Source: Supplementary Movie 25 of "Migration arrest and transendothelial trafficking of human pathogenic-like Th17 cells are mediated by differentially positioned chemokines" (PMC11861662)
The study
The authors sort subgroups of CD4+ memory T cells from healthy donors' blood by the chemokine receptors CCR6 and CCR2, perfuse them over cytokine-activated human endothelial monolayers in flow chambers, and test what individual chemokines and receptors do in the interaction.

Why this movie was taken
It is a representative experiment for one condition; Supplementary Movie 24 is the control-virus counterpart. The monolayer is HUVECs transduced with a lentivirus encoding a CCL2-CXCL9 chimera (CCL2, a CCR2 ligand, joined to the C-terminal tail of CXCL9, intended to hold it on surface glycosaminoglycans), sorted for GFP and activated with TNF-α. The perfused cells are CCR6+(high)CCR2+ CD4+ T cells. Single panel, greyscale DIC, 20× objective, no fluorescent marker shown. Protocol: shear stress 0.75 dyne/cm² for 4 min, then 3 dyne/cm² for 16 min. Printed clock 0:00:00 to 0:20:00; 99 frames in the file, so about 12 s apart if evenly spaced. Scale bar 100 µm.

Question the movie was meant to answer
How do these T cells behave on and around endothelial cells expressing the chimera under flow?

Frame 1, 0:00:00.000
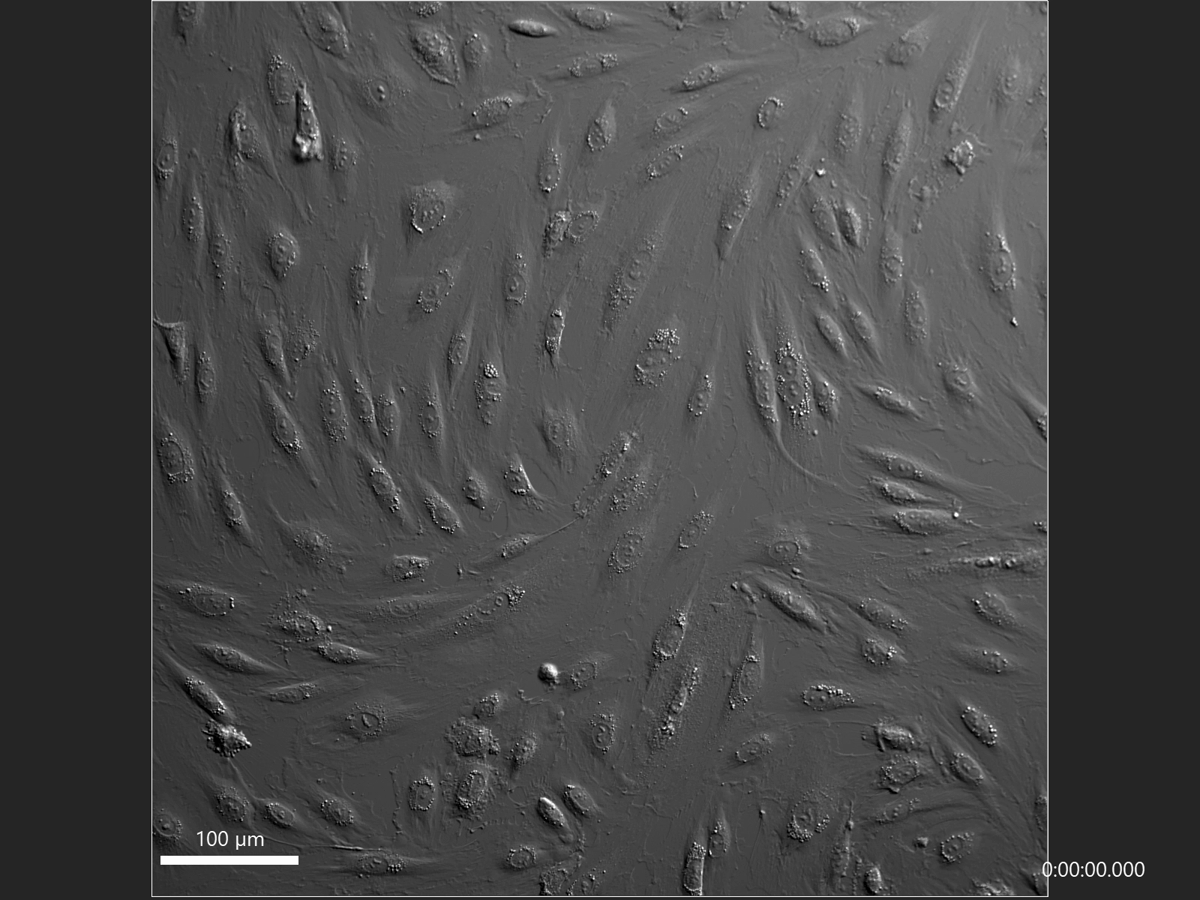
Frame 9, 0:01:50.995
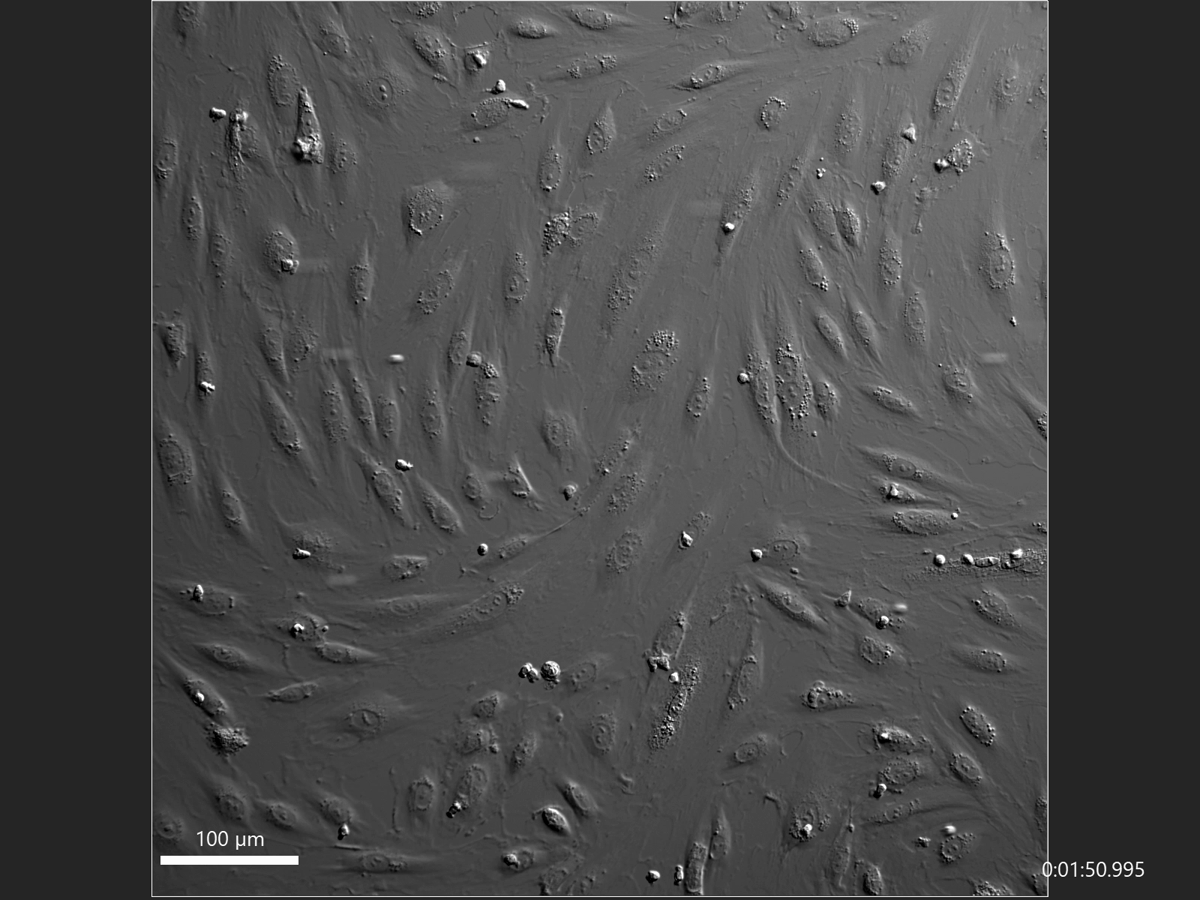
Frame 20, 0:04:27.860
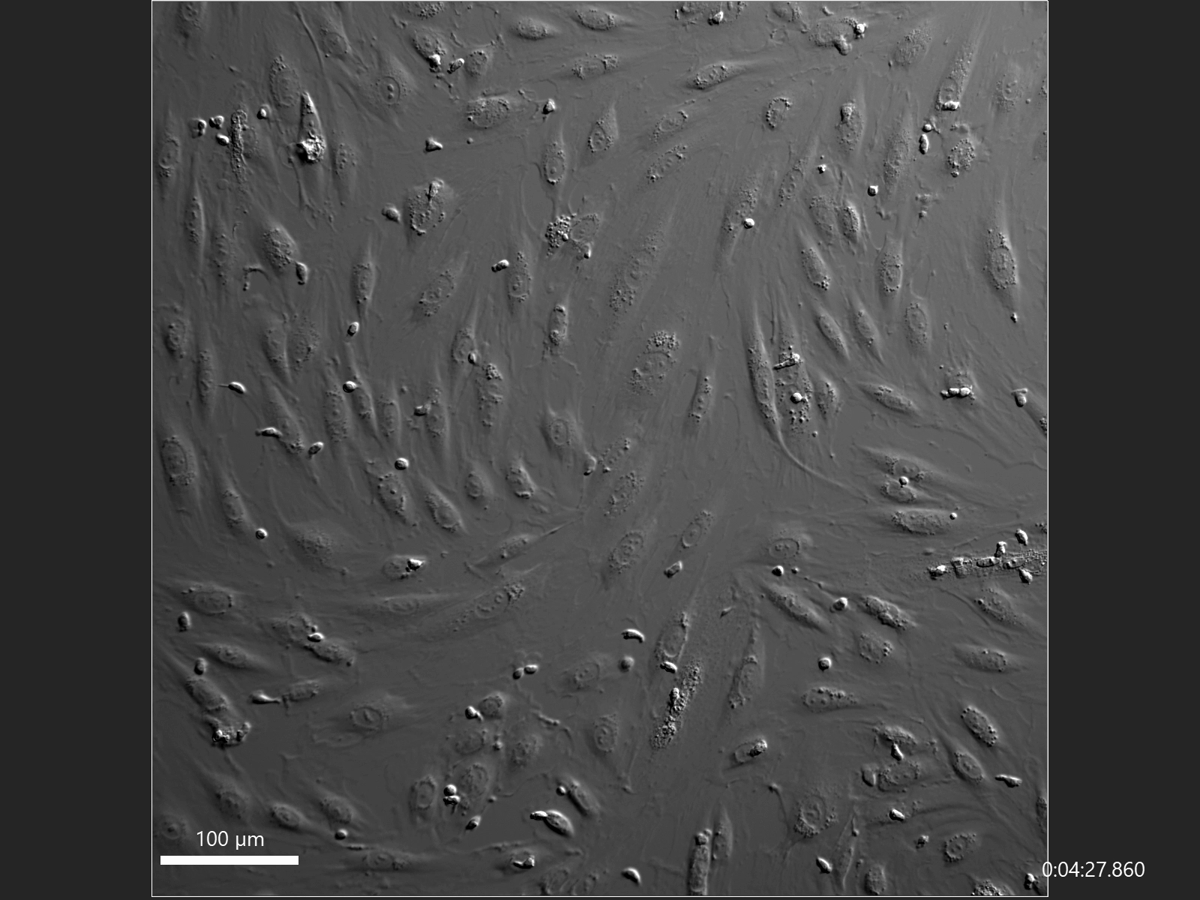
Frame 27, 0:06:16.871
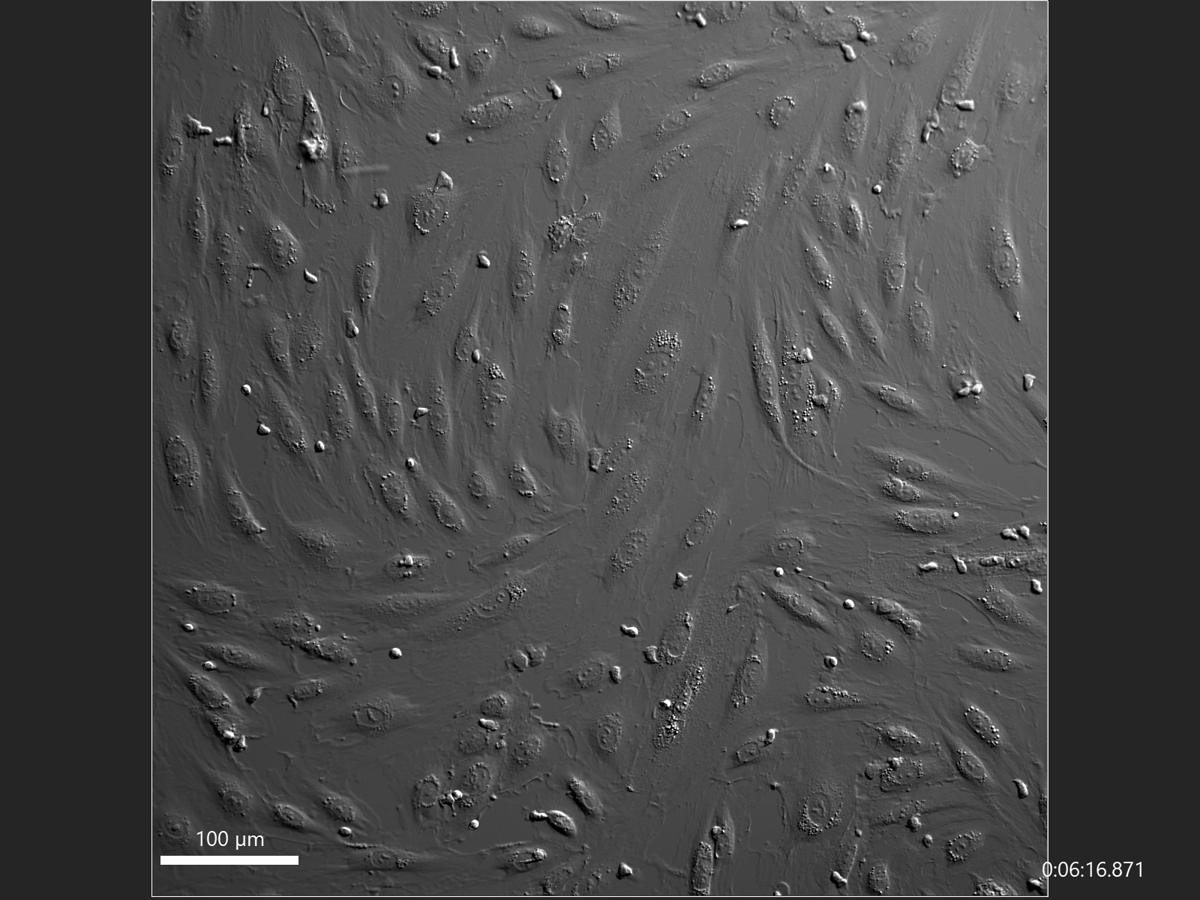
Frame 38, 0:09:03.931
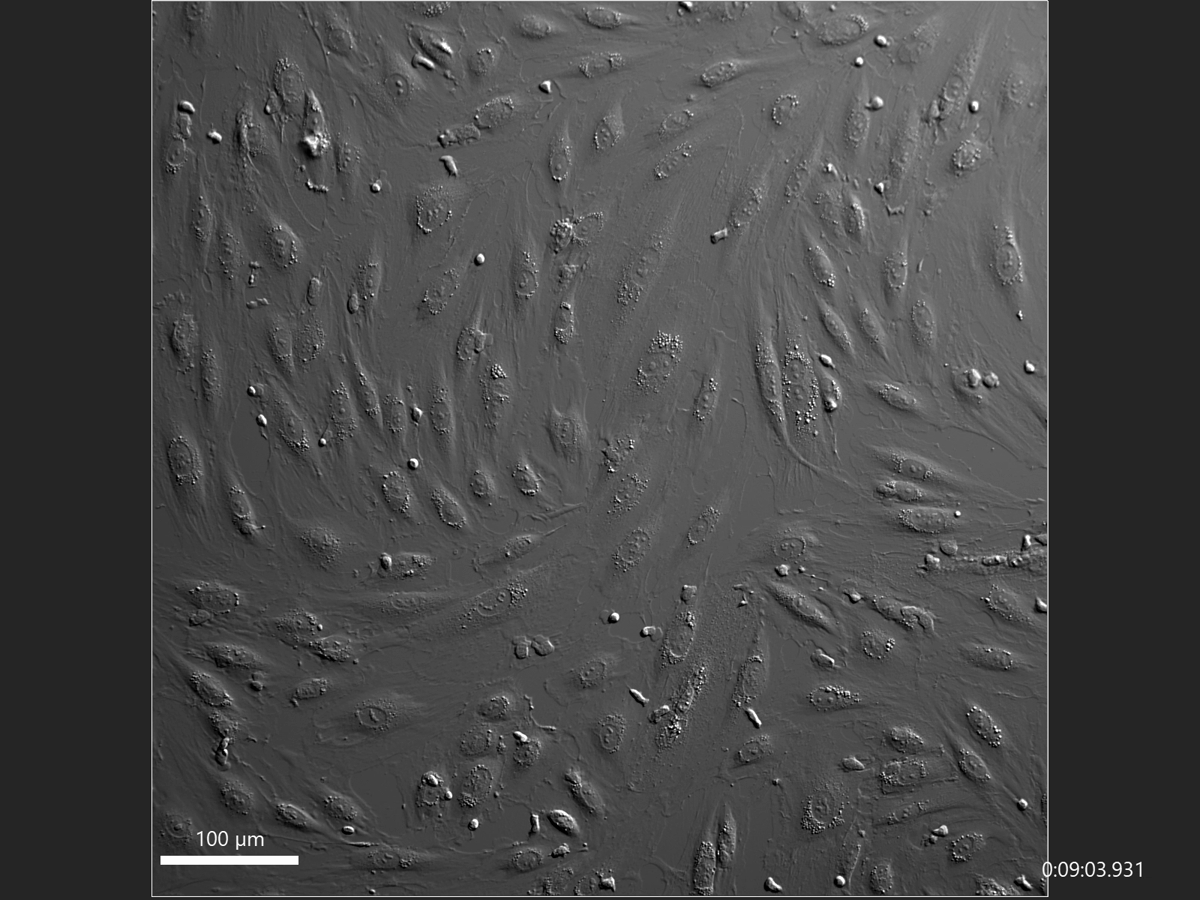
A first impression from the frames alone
Polarised T cells round up around the planned shear rise and then stay compact for minutes. Seen: several T cells that were elongated or comma-shaped at 3:42-4:28 are compact and round by about 5:15-6:17. They stay near the same places and remain round to about 8:06. Known: more shear usually strengthens integrin adhesion and often promotes spreading and crawling. Inference: the fourfold force step may briefly collapse polarity, or tail and front may retract while adhesion is reinforced, giving a pause before crawling resumes or the cell crosses. The notes mention compaction only in passing. The shear step was not seen directly, and cells also round up spontaneously, so the timing link is tentative.

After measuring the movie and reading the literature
Rounded T cells mostly crossed later
Seven T cells followed on one patch of blood-vessel lining became compact at different times around a rise in flow, and six of them later seemed to slip under the lining from about the same spot, so a shared reaction to the stronger flow is not shown.

What cannot be decided comes first. Every movie in this study has the same shear step at 4 min, so no test here can separate an effect of force from an effect of time. I also did not measure, blind and across the field, whether round cells cross more often than polarised ones.

The first reader saw polarised T cells round up near the step and stay compact. Locally this is there. The step is probably visible: focus blurs at 4:12 and the field shifts by up to 1.8 px over the next frames. Of seven cells followed in the fan, three (A, C, E) became compact in the stated window; A fell from an aspect ratio of about 2-2.6 to 1.1-1.3. The others did not fit: D was round earlier, B lengthened through the step, and F and G stayed irregular until about 9-10.5 min. E began shortening before the disturbance.

Over 24 matched cells, mean aspect ratio was 1.55 before and 1.51 after, 7 falling and 6 rising (p = 0.81). False steps at other times gave broadly similar rounding fractions, but the curve has one of its highest points, about 0.29, near frame 22, where the windows straddle the real step. Movies 26 (p = 0.07) and 24 (p = 0.11) lean downward without significance; Movie 5 had five cells. Segmentation was noisy and incomplete. A shared response is therefore not supported, though a modest effect in a subset is not excluded.

What follows is clearer. Six of the seven cells later darken and flatten near where they were round, while a flat body spreads beside or below a shrinking bright dot. Onsets run from about 5:30 to 16 min. Similar sequences appear by eye, uncounted, with control virus and untransduced endothelium. The likeliest reading, about 60%, is that compaction here mostly belongs to the run-up to and passage through the layer, on each cell's own timetable. Crossing is inferred from brightness and shape. B rounded and did not cross, A lengthened again before crossing, several compact cells waited for minutes, and the seven were chosen after viewing.

The paper scores crossing by stepwise darkening and plots it in Fig. 7c but does not analyse shape in the passages read. The nearest opened paper, PMC5810271, describes polarised crawling, protrusion through junctions and crawling beneath the layer. What remains new is small: staggered compact pauses in a few cells. Separately, Fig. 7c plots about 3-8 crossings per field, while I see at least about 12 by unblinded eye; a recount under the authors' rules would settle that.

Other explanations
1. Shear-step loss of polarity (first reader): about 15% as a contributor. For: A, C and E become compact within about 1.5 min of the step; false-step curve has a peak near frame 22; Movies 26 and 24 lean downward. Against: staggered times (3 of 7 in the window), E starting early, B lengthening through it, no cohort change in this movie.
2. Ordinary shape fluctuation of arrested cells, plus selection of a few: about 20%. For: similar elongated-to-round fractions at other times, 2 of 9 round cells elongating. Against: six of seven compact cells went on to darken, though no base rate is known.
3. Focus artefact: under 5%. Frame 19 is blurred, but rounded shapes persist long after focus recovers.
4. Death or detachment: under 3% for the group. Six of seven persist as flat bodies.
5. Chimera-specific effect: not testable here; similar sequences seen by eye with control virus and untransduced endothelium.

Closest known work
Nearest opened: PMC5810271 (keyword passages): T cells on TNF-activated endothelium under flow crawl with polarised shape, send protrusions through junctions, cross and crawl beneath the layer. Same: bright on top, flat beneath. Different: no rounded phase lasting minutes found in the passages read.
PMC8121105 (opened, keyword passages): CD4 effector-memory T cells accumulate at low shear, then a rise; polarise, crawl, probe, insert the nucleus. No step-aligned rounding found there.
PMC11861662 (source, opened): same cells, same darkening criterion, no shape analysis.
PMC9582530 (title and abstract opening only): a lead, human effector-memory crossing under flow.
Left as new: at most a description of staggered compact pauses of minutes before crossing in seven cells; absence from the passages read does not show it is unpublished.

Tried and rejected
Whole-frame median AR: contaminated by endothelial granules, not relied on; in the main movie it drifts down slightly, from about 1.6 to 1.5, over frames 17-33, which would fit either a slow decline or a step effect. Cohort test: null in the main movie. False-step test: mostly null but with a peak near the step, as stated. In a check high AR in Movies 24 and 26 partly reflects static endothelial edges. First seeded tracker failed, replaced; F was lost and read by eye. Movie 24 has repeated frames at 16:03 and frame intervals vary, so times come from the printed clock. No blind field-wide crossing count and no round-versus-polarised crossing rate was made.

